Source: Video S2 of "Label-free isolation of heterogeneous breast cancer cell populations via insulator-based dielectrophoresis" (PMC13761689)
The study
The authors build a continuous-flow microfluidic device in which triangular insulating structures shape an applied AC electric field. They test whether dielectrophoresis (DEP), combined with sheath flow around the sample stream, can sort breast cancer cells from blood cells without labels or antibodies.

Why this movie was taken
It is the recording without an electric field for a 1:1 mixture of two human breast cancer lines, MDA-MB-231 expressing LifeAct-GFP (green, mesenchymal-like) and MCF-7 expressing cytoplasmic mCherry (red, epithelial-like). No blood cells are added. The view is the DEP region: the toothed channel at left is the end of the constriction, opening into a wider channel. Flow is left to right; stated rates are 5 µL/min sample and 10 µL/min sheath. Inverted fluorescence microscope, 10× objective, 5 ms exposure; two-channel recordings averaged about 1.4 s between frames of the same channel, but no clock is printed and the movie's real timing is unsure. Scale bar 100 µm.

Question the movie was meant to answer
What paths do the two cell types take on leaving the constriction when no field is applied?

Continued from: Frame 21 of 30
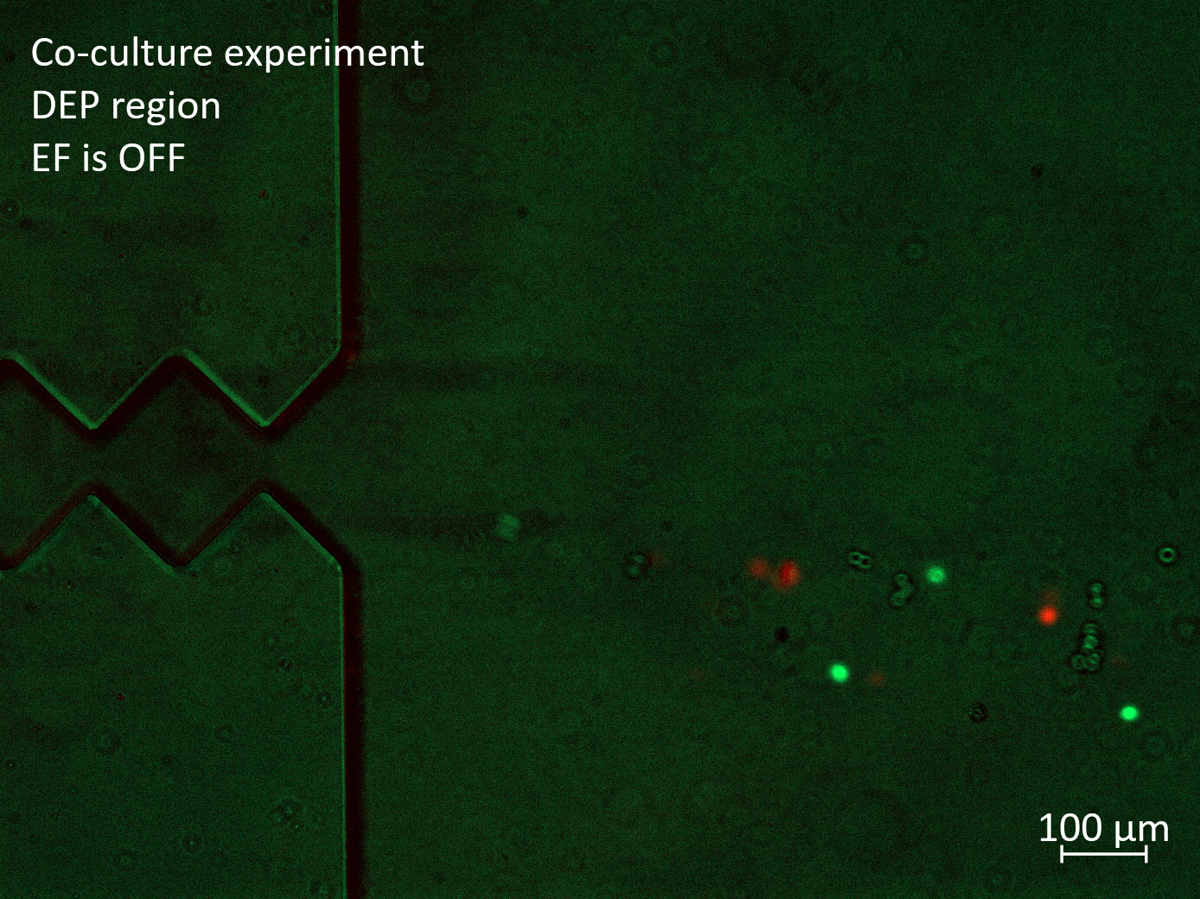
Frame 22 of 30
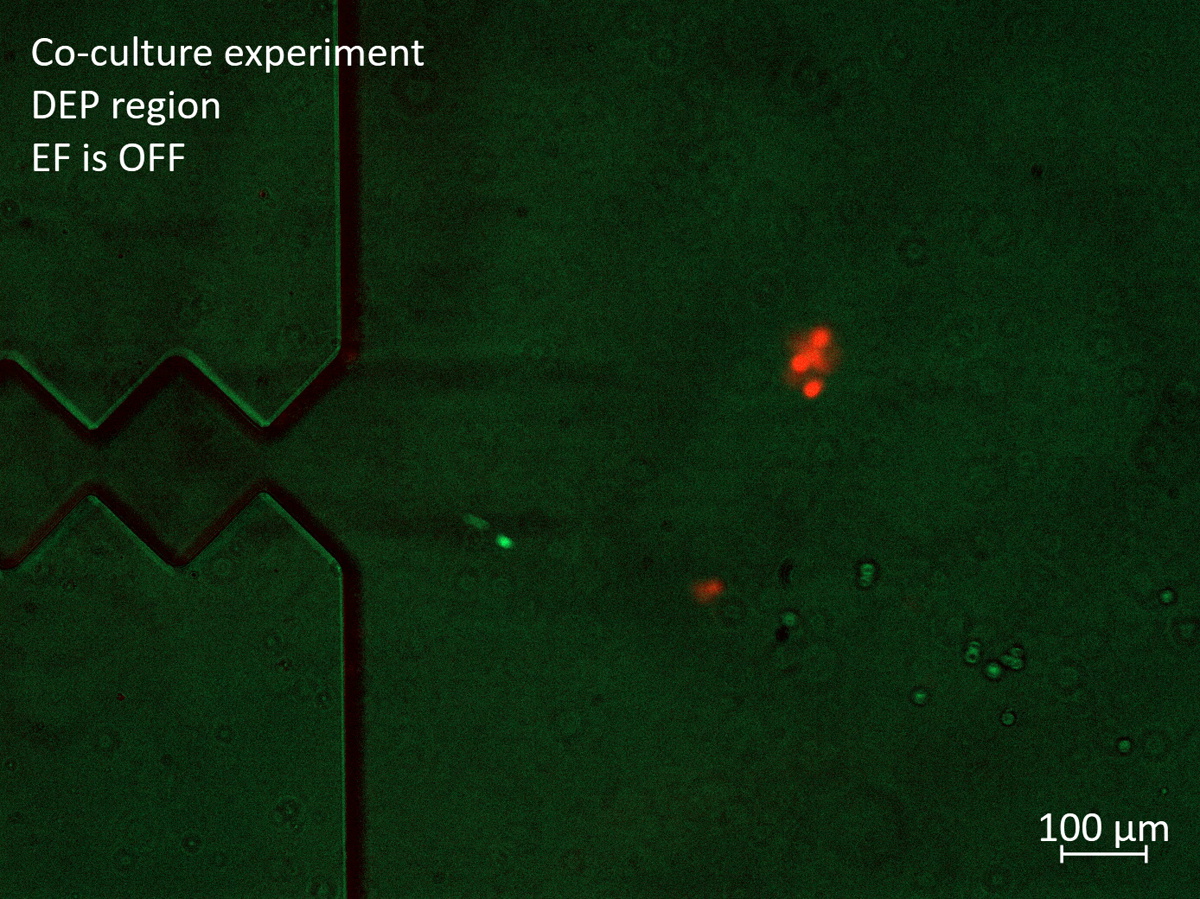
Flow alone now carries a large MCF-7 cluster to the side of the axis opposite most cells, the clearest sign yet that the off-axis bias is not absolute. Its three bright mCherry lobes and blurred cells between them, probably at another depth, span roughly 60 by 85 µm and centre about 115 µm off-axis. So large a body probably passed the last gap lengthwise or by flexing at its cell–cell contacts. Its size may have pushed it out of the streamlines single cells follow, but entry position could explain this too. Either way, it weakens my idea that large MCF-7 bodies stay near the axis.

On the usual side, two LifeAct-GFP-positive MDA-MB-231 cells, about 70 and 95 µm off, are stretched along the outward-bending stream, and an MCF-7 body lies farther downstream at about 150 µm.

The MCF-7 body that overlapped the stuck dark debris is gone while the debris remains, so it was not captured.

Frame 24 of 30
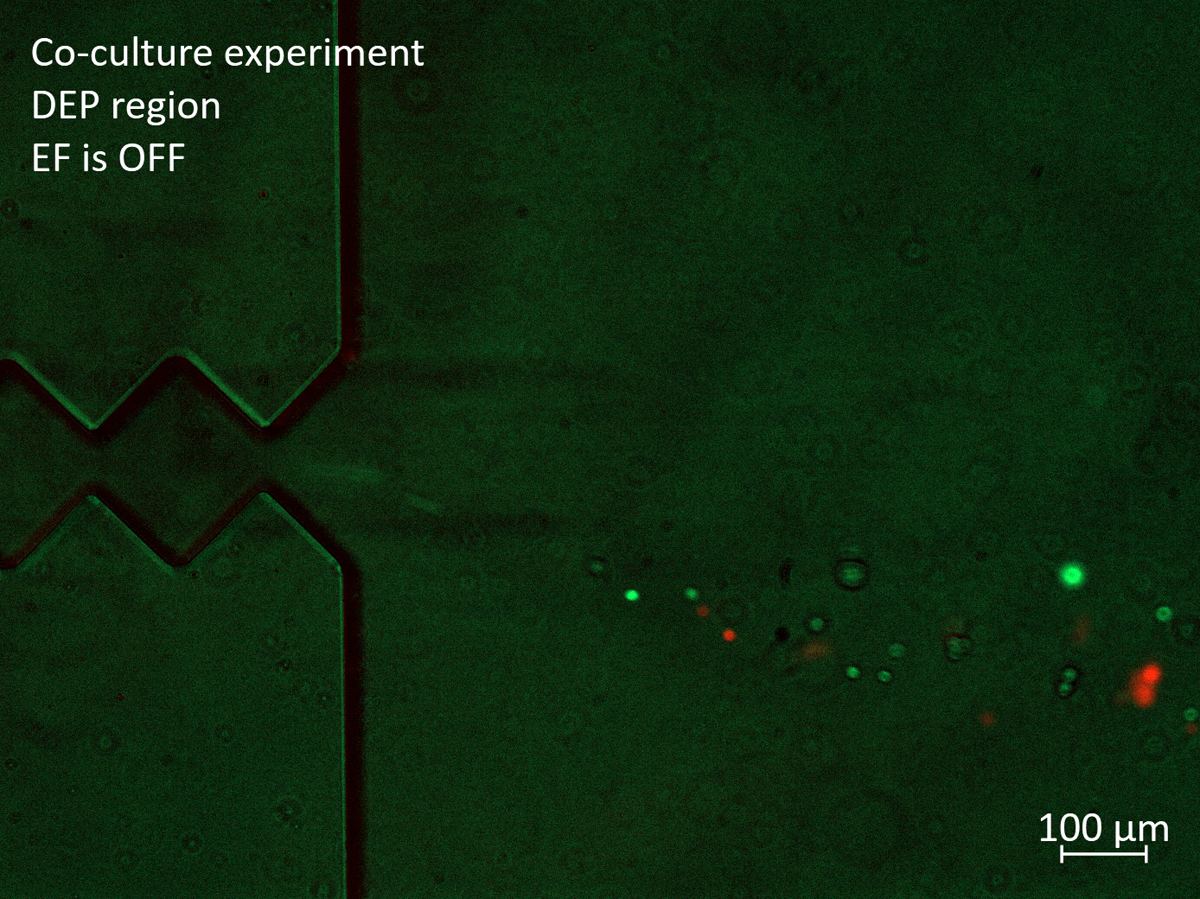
Flow alone brings a denser mixed burst through, and this time MDA-MB-231 takes the inner lane: far downstream, a large LifeAct-GFP-bright cell lies about 135 µm off the axis, while a joined MCF-7 body of about 40 by 60 µm lies about 265 µm off. This reverses the gap at frame 17, which argues that such gaps come from chance entry position, not cell line. Faint MCF-7 cells span about 200–315 µm. Nearer the exit, MDA-MB-231 cells at about 160 µm and small MCF-7 cells at about 180–205 µm follow one another along the same outward slope.

The large MCF-7 cluster across the axis was swept away by the next frame, and another large MCF-7 body now lies far out on the usual side, so size does not set one path.

Two weakly GFP-positive streaks, probably MDA-MB-231, capture the slowing: about 14 mm/s just past the teeth, then 5–6 mm/s slightly farther out, while downstream cells remain round.

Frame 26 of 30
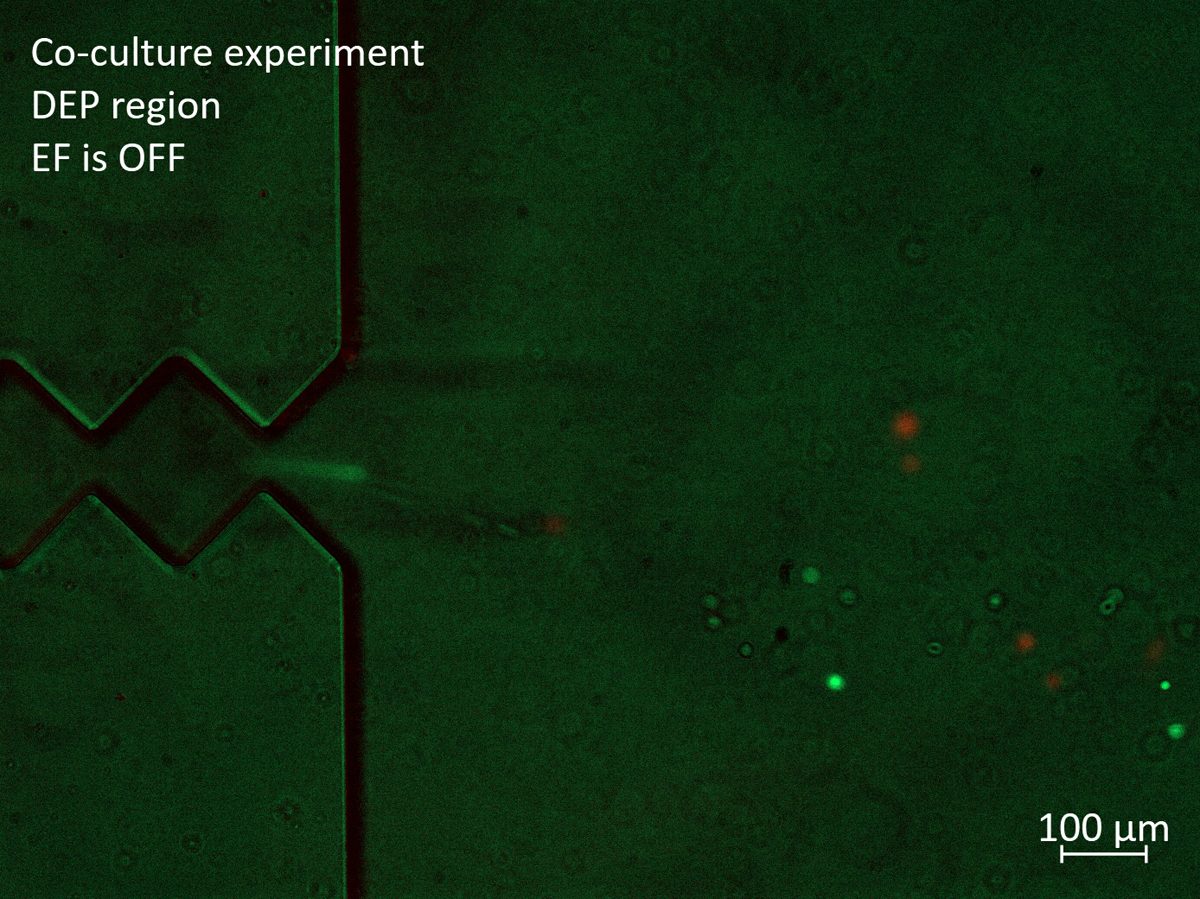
Flow alone now carries two MCF-7 cells along and just across the constriction's axis, while both lines still share the usual outer fan. After a brief lull, these blurred mCherry bodies appear about 4 µm and 40 µm off-axis, the second toward the opposite side. Their blur suggests a different depth, where streamlines and speed could differ, though off-centre entry alone could put them there. They look like separate cells, so the near-axis lane is not reserved for large clusters.

On the usual side, three faint MCF-7 cells lie about 210–260 µm off-axis, overlapping LifeAct-GFP-bright MDA-MB-231 cells at about 260 and 315 µm. So far no bright MDA-MB-231 cell has used the axis or far side of the wide chamber, but the GFP-positive ringed cell near the axis at frame 16, and a very dim blurred one about 70 µm across it at frame 24, probably belong to that line. A loose bias remains possible; numbers are small.

Both lines are also caught entering off-centre on the usual side. A GFP-positive streak, probably MDA-MB-231, leaves the last gap only about 12 µm off-axis at over 20 mm/s, and a very faint mCherry streak farther upstream runs about 20 µm off. Small entry offsets again precede a wide fan.

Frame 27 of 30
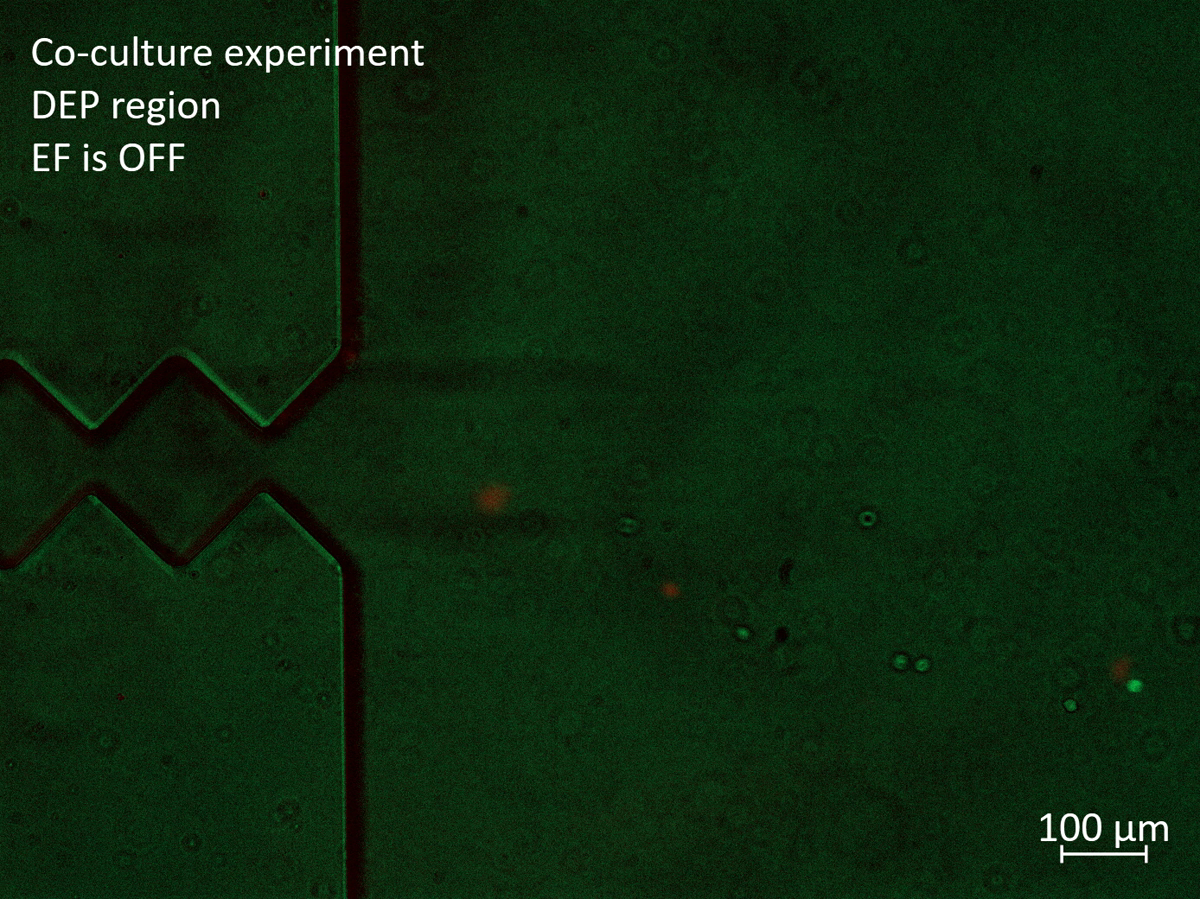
Flow alone returns the visible MCF-7 cells to the usual outward fan: the near-axis pair has been swept away, no clear MCF-7 body is left on the axis or across it, and the constriction has emptied again. Three mCherry-positive bodies lie about 45, 150 and 245 µm off-axis with increasing distance from the exit. They are different cells, but together they suggest a course that bends steeply outward and then flattens, as streamlines would once they have spread across the wide channel.

Far downstream, a LifeAct-GFP-bright MDA-MB-231 cell lies about 265 µm off, within 20 µm sideways of the outermost MCF-7 body, so the lines still share this lane. The two look almost in contact, but the channels are exposed at different moments and the MCF-7 body is blurred, probably at another depth, so adhesion between them cannot be inferred. Two small ringed cells side by side at about 240 µm are probably dim MDA-MB-231, but remain unassigned.

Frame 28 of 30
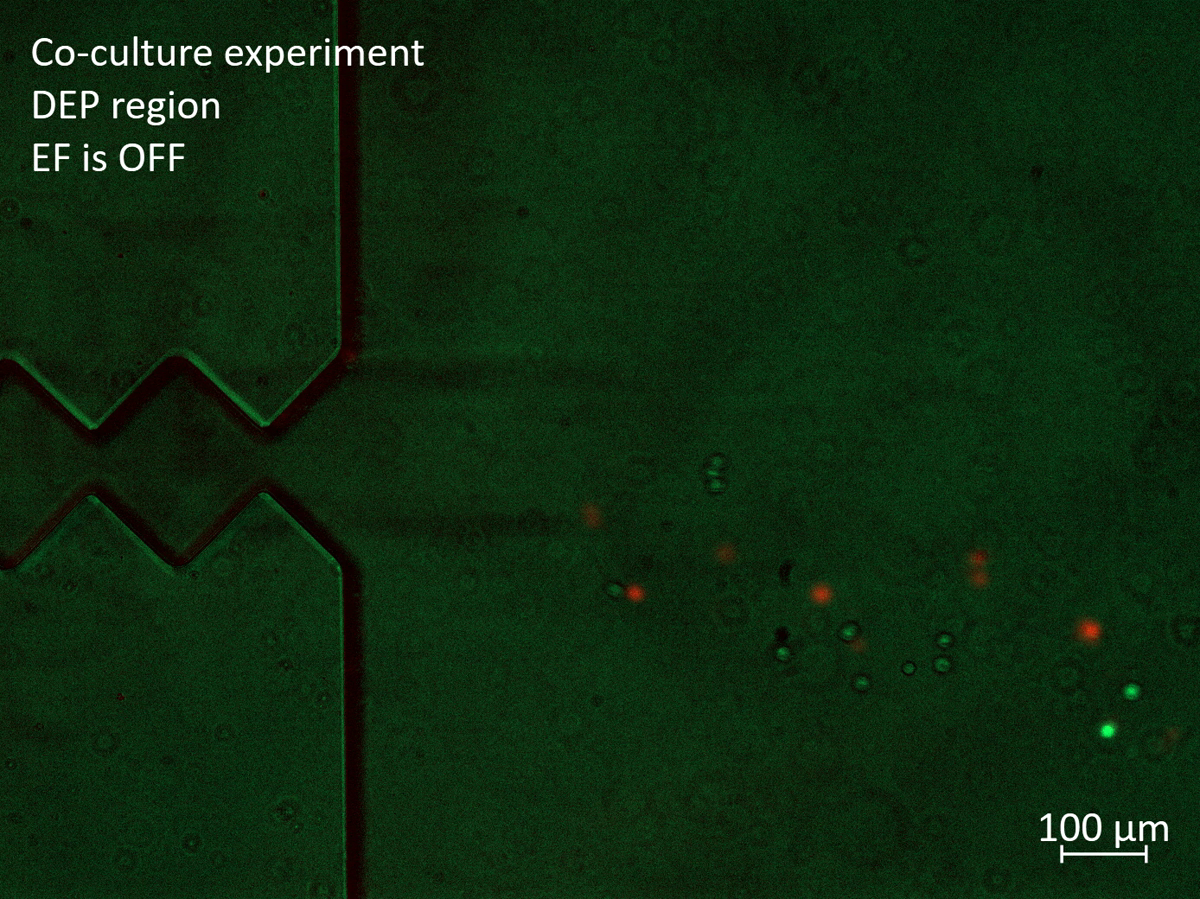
Flow alone now carries a dense, MCF-7-rich burst into the usual fan, where bright MCF-7 cells take mostly inner lanes but both lines still reach the outermost one. The mCherry-positive bodies span about 65–325 µm off the constriction's axis. Far downstream, two LifeAct-GFP-bright MDA-MB-231 cells at about 275 and 320 µm lie between a bright MCF-7 cell at about 200 µm and a faint, probably out-of-focus one at about 325 µm. A loose inner bias for MCF-7 remains possible, but not field-free separation.

Two MCF-7 cells at nearly the same distance from the exit lie about 65 and 160 µm off-axis, so my single bending course at frame 27 was too simple; cells probably follow a family of streamlines set by entry position and depth.

A joined MCF-7 pair and a near-axis group of about three unassigned ringed cells both lie crosswise to the flow, which fits reorientation in widening flow, though tumbling could also explain it.

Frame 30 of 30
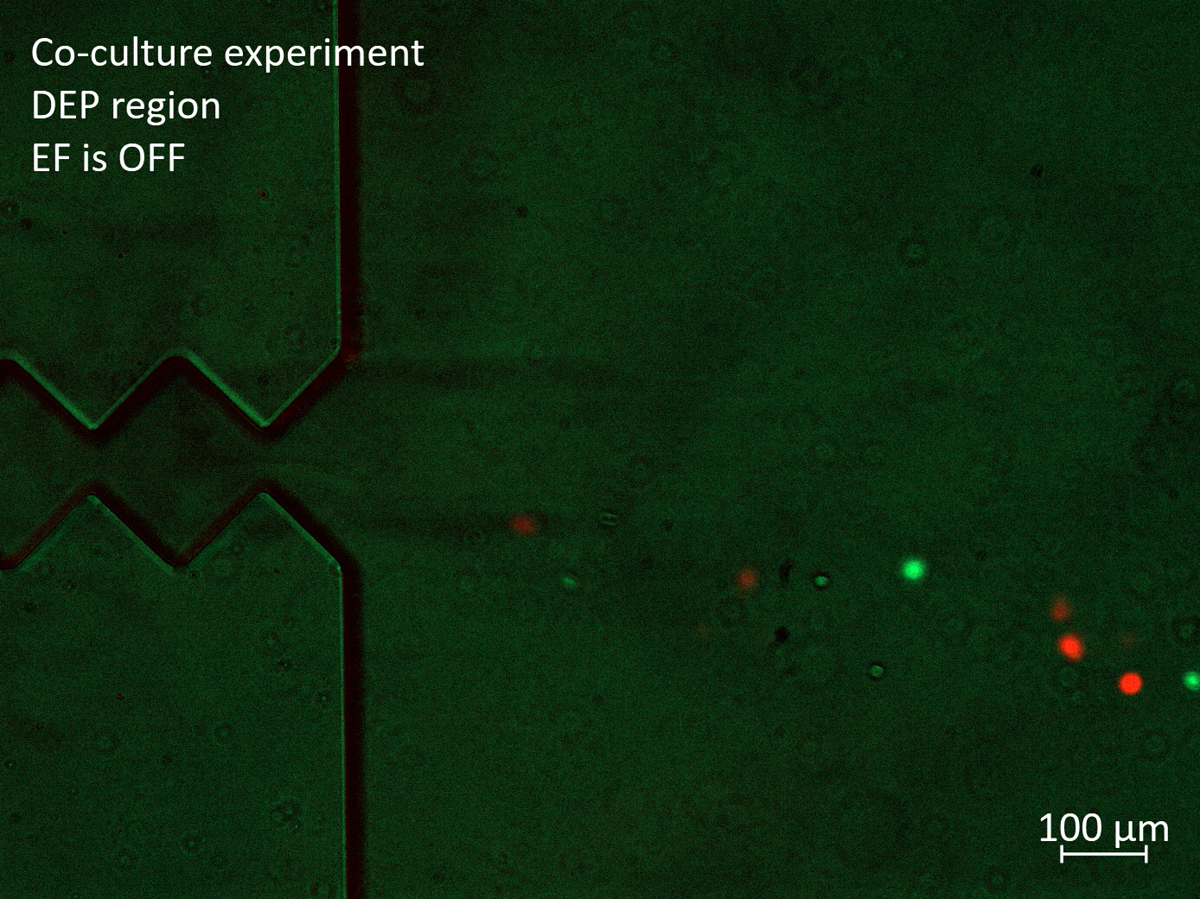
Flow alone ends the movie with both lines in the usual off-axis fan, and this set gives no support to the inner bias for MCF-7 raised at frame 28. A bright LifeAct-GFP MDA-MB-231 cell lies only about 130 µm off the constriction's axis, slightly closer in than a faint MCF-7 cell upstream of it, at about 140 µm. Far downstream, a bright MCF-7 cell and an MDA-MB-231 cell share one lane, both about 260 µm off. All these cells are probably new arrivals.

Near the exit, a small, tilted, weakly GFP-positive body only about 8 µm wide is already about 140 µm out, roughly twice as far as an MCF-7 cell nearby. It is probably a fragment, and fits small bodies using streamlines closer to the wall.

Across the movie, size goes with path in both lines: at a given distance from the exit, bodies that look smaller lie farther out (rank correlation about −0.6 for each), with exceptions such as the joined MCF-7 body far out at frame 24. This may be mild hydrodynamic sorting as the stream leaves the narrow gap, together with entry position and depth; blur also changes apparent size. Once size is allowed for, no clear difference between the lines remains, giving a baseline against which to judge DEP.

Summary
Detached, mostly rounded MDA-MB-231 and MCF-7 cells pass through as passive cargo. With no field, no dielectrophoretic force acts on them, so flow, entry position, depth and body size probably set their paths. Timing is uncertain; at about 1.4 s per frame, the 30 frames span roughly 40 s.

Cells already lay mostly to one side of the constriction's axis in frame 1. Both lines were caught entering slightly off-centre on that side: MCF-7 in frames 1, 6, 16 and 26, and MDA-MB-231 in frames 9, 14 and 26. Their fluorescent streaks run about 6–24 µm off-axis and imply roughly 20–30 mm/s. In the wide chamber the cells slowed, stayed nearly round and spread along outward-bending streamlines, probably because of uneven sheath flow. Cells were almost all replaced between frames, so these paths are pieced together from different cells. Numbers per frame varied about as much as chance would give.

Temporary gaps between the lines appeared, then vanished or reversed (frames 6, 17, 24). A large MCF-7 cluster crossed to the far side in frame 22 (~29 s). The movie ended with both lines in the usual fan.

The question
Without a field, both lines leave the constriction slightly off-axis and fan out to the same side, with largely overlapping paths. Frames 14, 16, 21 and 30 show this best: in frame 30 a bright MCF-7 cell and an MDA-MB-231 cell are both about 260 µm off-axis. Frames 6 and 17 show gaps between the lines, but frame 24 shows the reverse order.

Pooled over the movie, MCF-7 bodies lie somewhat nearer the axis (median about 170 µm, against 220 µm for MDA-MB-231). Size explains most of this: larger bodies of both lines lie farther in, and once size is allowed for, the remaining difference of about 12 µm could be chance. Some MCF-7 bodies used the axis or far side (frames 6, 17, 22, 26); no bright MDA-MB-231 cell did in the wide chamber, though weaker GFP-positive cells passed near or across the axis (frames 16, 24).

In the matching field-on recording, more than half of the fluorescent bodies beyond the constriction collect along the exit wall, on both sides; none do here. The movie answers clearly that flow alone does not separate the lines cleanly, but only partly what the paths are: single cells cannot be tracked, many are dim, and numbers are small.

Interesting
1. Smaller bodies travel farther out in both lines (rank correlation about −0.6), and GFP-positive specks only about 5–8 µm wide are among the outermost (frames 8, 10). This resembles pinched-flow fractionation, where a stream held to one side of a narrow segment sorts by size as the channel opens (simulated in PMC5002493). I am fairly sure of the trend, less sure of the cause: this gap is wide for single cells, and focus affects apparent size. Running beads of known sizes, field off, with sheath flows varied would test it. The specks may be blebs or fragments of MDA-MB-231 cells; comparing inlet and outlet samples with viability and membrane dyes would show whether the device makes them.

2. MCF-7 bodies often have several lobes, and a cluster of about 60 by 85 µm appears beyond a gap of about 70 µm (frame 22). Its adhesions, probably E-cadherin, which is high in MCF-7 and undetectable as mRNA in MDA-MB-231 (PMC2217560), may have survived detachment and flow. I am fairly sure it is a cluster, less sure of the cause, and it could have re-formed after the gap. Calcium chelation or E-cadherin blocking, with high-speed imaging through the gap, would test this.

3. Cells range from very bright for LifeAct-GFP to nearly unlabelled rings (frames 8, 22). Many rings are probably MCF-7 cells seen only by transmitted light, because mCherry is recorded at another moment; uneven reporter expression, actin content or focal depth could add to this. Confidence is low to moderate. Flow cytometry of each line, phalloidin staining and simultaneous two-channel imaging would separate these.

